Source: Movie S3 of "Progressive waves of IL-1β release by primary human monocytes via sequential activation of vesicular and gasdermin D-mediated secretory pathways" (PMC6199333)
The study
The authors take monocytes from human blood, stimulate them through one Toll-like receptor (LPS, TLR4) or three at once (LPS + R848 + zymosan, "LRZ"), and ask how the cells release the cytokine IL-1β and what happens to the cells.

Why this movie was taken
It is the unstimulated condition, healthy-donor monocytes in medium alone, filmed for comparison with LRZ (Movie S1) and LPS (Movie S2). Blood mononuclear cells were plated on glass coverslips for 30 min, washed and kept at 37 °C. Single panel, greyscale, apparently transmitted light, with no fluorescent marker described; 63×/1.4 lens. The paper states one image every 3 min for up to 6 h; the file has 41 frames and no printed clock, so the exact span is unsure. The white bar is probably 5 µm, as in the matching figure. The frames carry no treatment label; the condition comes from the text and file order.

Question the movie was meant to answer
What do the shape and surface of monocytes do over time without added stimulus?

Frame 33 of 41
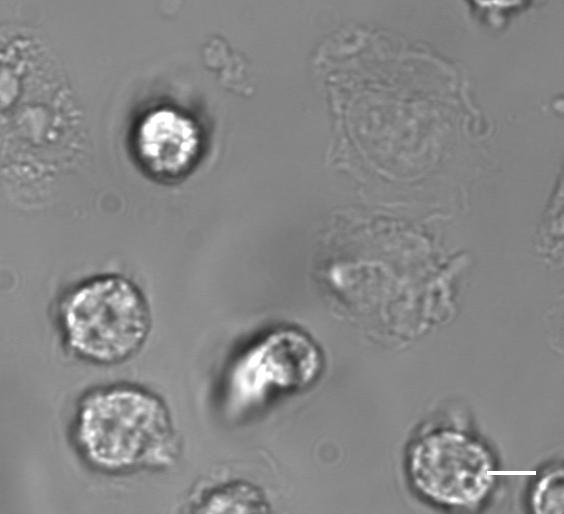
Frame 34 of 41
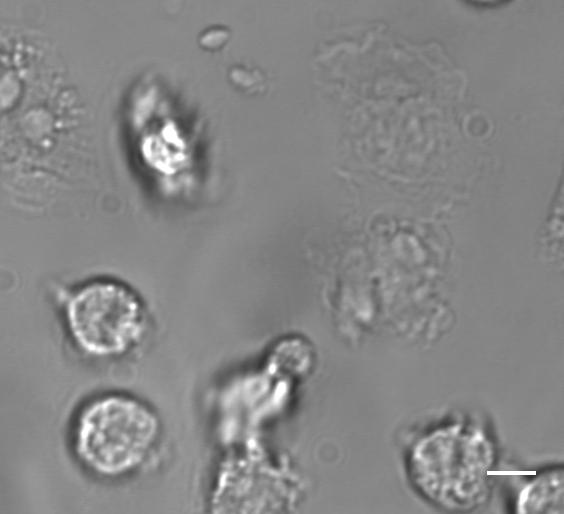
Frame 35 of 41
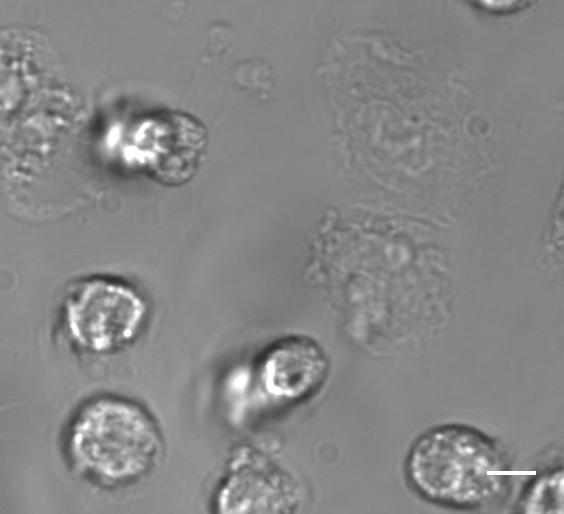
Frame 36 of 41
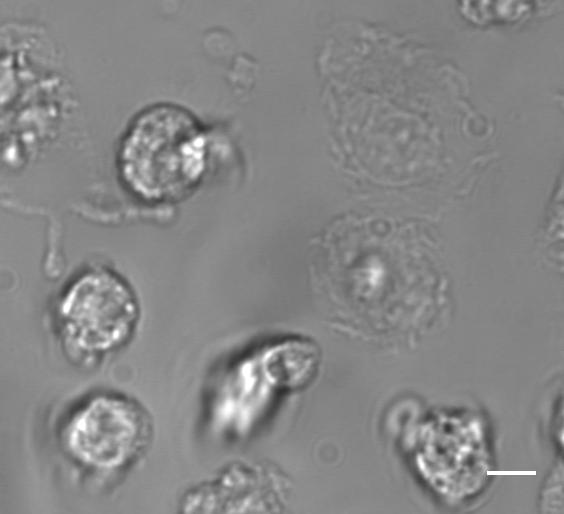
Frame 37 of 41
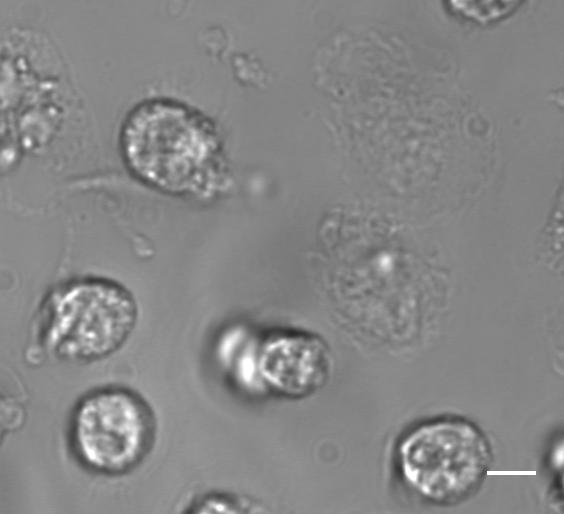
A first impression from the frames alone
A thin smooth-edged skirt spreads one frame before the cell condenses, and strings then lie along its former edge. Seen: in frame 35 a very thin sheet with a curved edge extends past the usual margin as the granules coarsen. In frame 36 the sheet is gone, the body has drawn back about 3 µm, and beaded strings lie along the old edge. Inference: the strings may form when a thin membrane sheet collapses into tubes that then bead, rather than growing only from the cell body. A brief spread before collapse could also be an early, visible warning of death. Retraction fibres left by the withdrawing edge are the main alternative.

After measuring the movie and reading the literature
Dying monocyte briefly spreads, then sprouts beaded strings
In a dish meant to show healthy unstimulated monocytes, one cell pushed out a thin rim over about four frames, then shrank, left a faint outline behind, and put out strings that mostly reach beyond the old rim and so are unlikely to be just its collapsed remains.

What cannot be tested comes first: the movie has no death marker or membrane dye, and 3 min separate frames. Cause and mechanism are inferred, from one cell.

Movie S3 is the unstimulated control at 4-6 h. The paper reports no significant changes and pictures a cell that stays flat. Yet 1 of 3 well-visible flat cells, cut by the upper-left image edge, dies near frame 35.

The skirt is real. A smooth bright rim lies at the lower margin, without drift. It does not appear in one frame: ridge amplitude stayed at or below 3.5 in frames 1-31, then climbed to 9.6 by frame 35, as the edge advanced about 1.5-2 µm. Granules coarsened and the body drew back 2-2.5 µm.

The claimed sequel is only partly right. A margin line remains after the collapse, at amplitude 4.3-5.0, and can be seen in frame 37. Of 4 strands in frame 36, 1 lies on the old rim; 3 lie mostly outside, by up to about 6 µm. These places held little structure in the frames just before. The downward branch joins the rim line and ends in a free swollen tip. A beaded string of about 19 µm is present by frame 39. Collapsed sheet or retraction fibres should lie inside the former outline, so outward extension fits most strands better. Sheet-to-tube conversion remains possible for the rim strand alone.

This fits known biology: primary monocytes dying spontaneously form beaded apoptopodia, and retracting apoptotic cells leave membrane inside the old boundary. Two facts count against it. Clear round blebs, expected before beaded strings, are not obvious, and round cells touch or adjoin some strands, so tethers to neighbours are not excluded.

The spread as a warning of death fared poorly. It was unusual for this margin, but surviving flat cells reach the same rim amplitude in most frames in 5 of 6 windows, and one window rose by a larger factor. In the LPS movie 2 of 2 collapsing cells blebbed without a skirt; a third left straight fibres. No other movie repeats the sequence.

I judge this a new case of a known kind: background apoptosis-like death with beaded strings and a probable footprint. What is left as new is a small rim advance before collapse, in one cell, most likely ordinary margin activity.

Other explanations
1. First reader's reading, sheet collapses into tubes. For: 1 of 4 strands lies on the rim (98%), and the rim box brightens gradually into frame 36. Against: 3 of 4 lie mostly outside; a margin line remains in the same place. As source of all strings about 5%; of the rim strand about 25%. That strand may equally be the footprint's own edge.
2. Retraction fibres or migrasomes. For: one S2 cell leaves straight fibres. Against: they should lie inside the former outline; these lie outside and shift between frames. About 8% for the long strings.
3. Strings belong to, or are tethers pulled by, neighbouring round cells or an off-screen cell. For: the upper round cell spans x 95-198 in frame 35 and overlaps the middle strand; the lower cell's top (y 264) adjoins the branch tip (y 276); round cells make short processes (frames 5, 23). Against: the branch joins the rim line and ends in a free bulb; strings appear with the condensation. About 14%.
4. The spread is a specific early warning of death. For: it exceeds this margin's own 31-frame range, and its 10-frame run above 1.8 times the median is longer than in any control window (maximum 2), although that run includes the footprint after death. Against: absolute amplitude is ordinary and one control window had a larger fold rise (string debris in frame 41 may contribute); 0 of 2 S2 collapses show it. About 8%.
5. Drift, focus or compression artefact: under 3%.

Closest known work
Nearest: PMC4490561 (opened by keyword): beaded apoptopodia in THP-1 and primary human CD14+ monocytes dying spontaneously without serum. Same: cell type, spontaneous death, beaded strings that shed beads. Differs: protrusions follow blebbing; no spread before collapse in the passages read.
PMC12528690 (opened by keyword): 'footprint of death', membrane left within the old boundary, first sheet-like, then rounding into vesicles. Same: residual margin. Differs: A431, HUVEC, MEF, HeLa; no monocyte example in the passages read.
PMC12817897 (opened by keyword): infected THP-1 macrophages extend filaments of tens of µm carrying beads. Differs: infection.
PMC7210108 (opened by keyword): beaded apoptopodia in infected THP-1 and primary monocytes.
PMC9950420, PMC9023195 (not opened; abstracts): migrasomes on retraction fibres of migrating cells.
Left as new: at most the rim advance before collapse and both structures in one primary monocyte, n = 1.

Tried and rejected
Texture correlation as proof of a static footprint: rejected, background correlated equally well. Low-threshold edge detection: too noisy. String components in a check include round-cell pixels; only strands checked by eye were used. Rim amplitude as a death-specific sign: not supported, surviving cells reach it routinely; control windows sit on other margins with different baselines, so the comparison is rough.

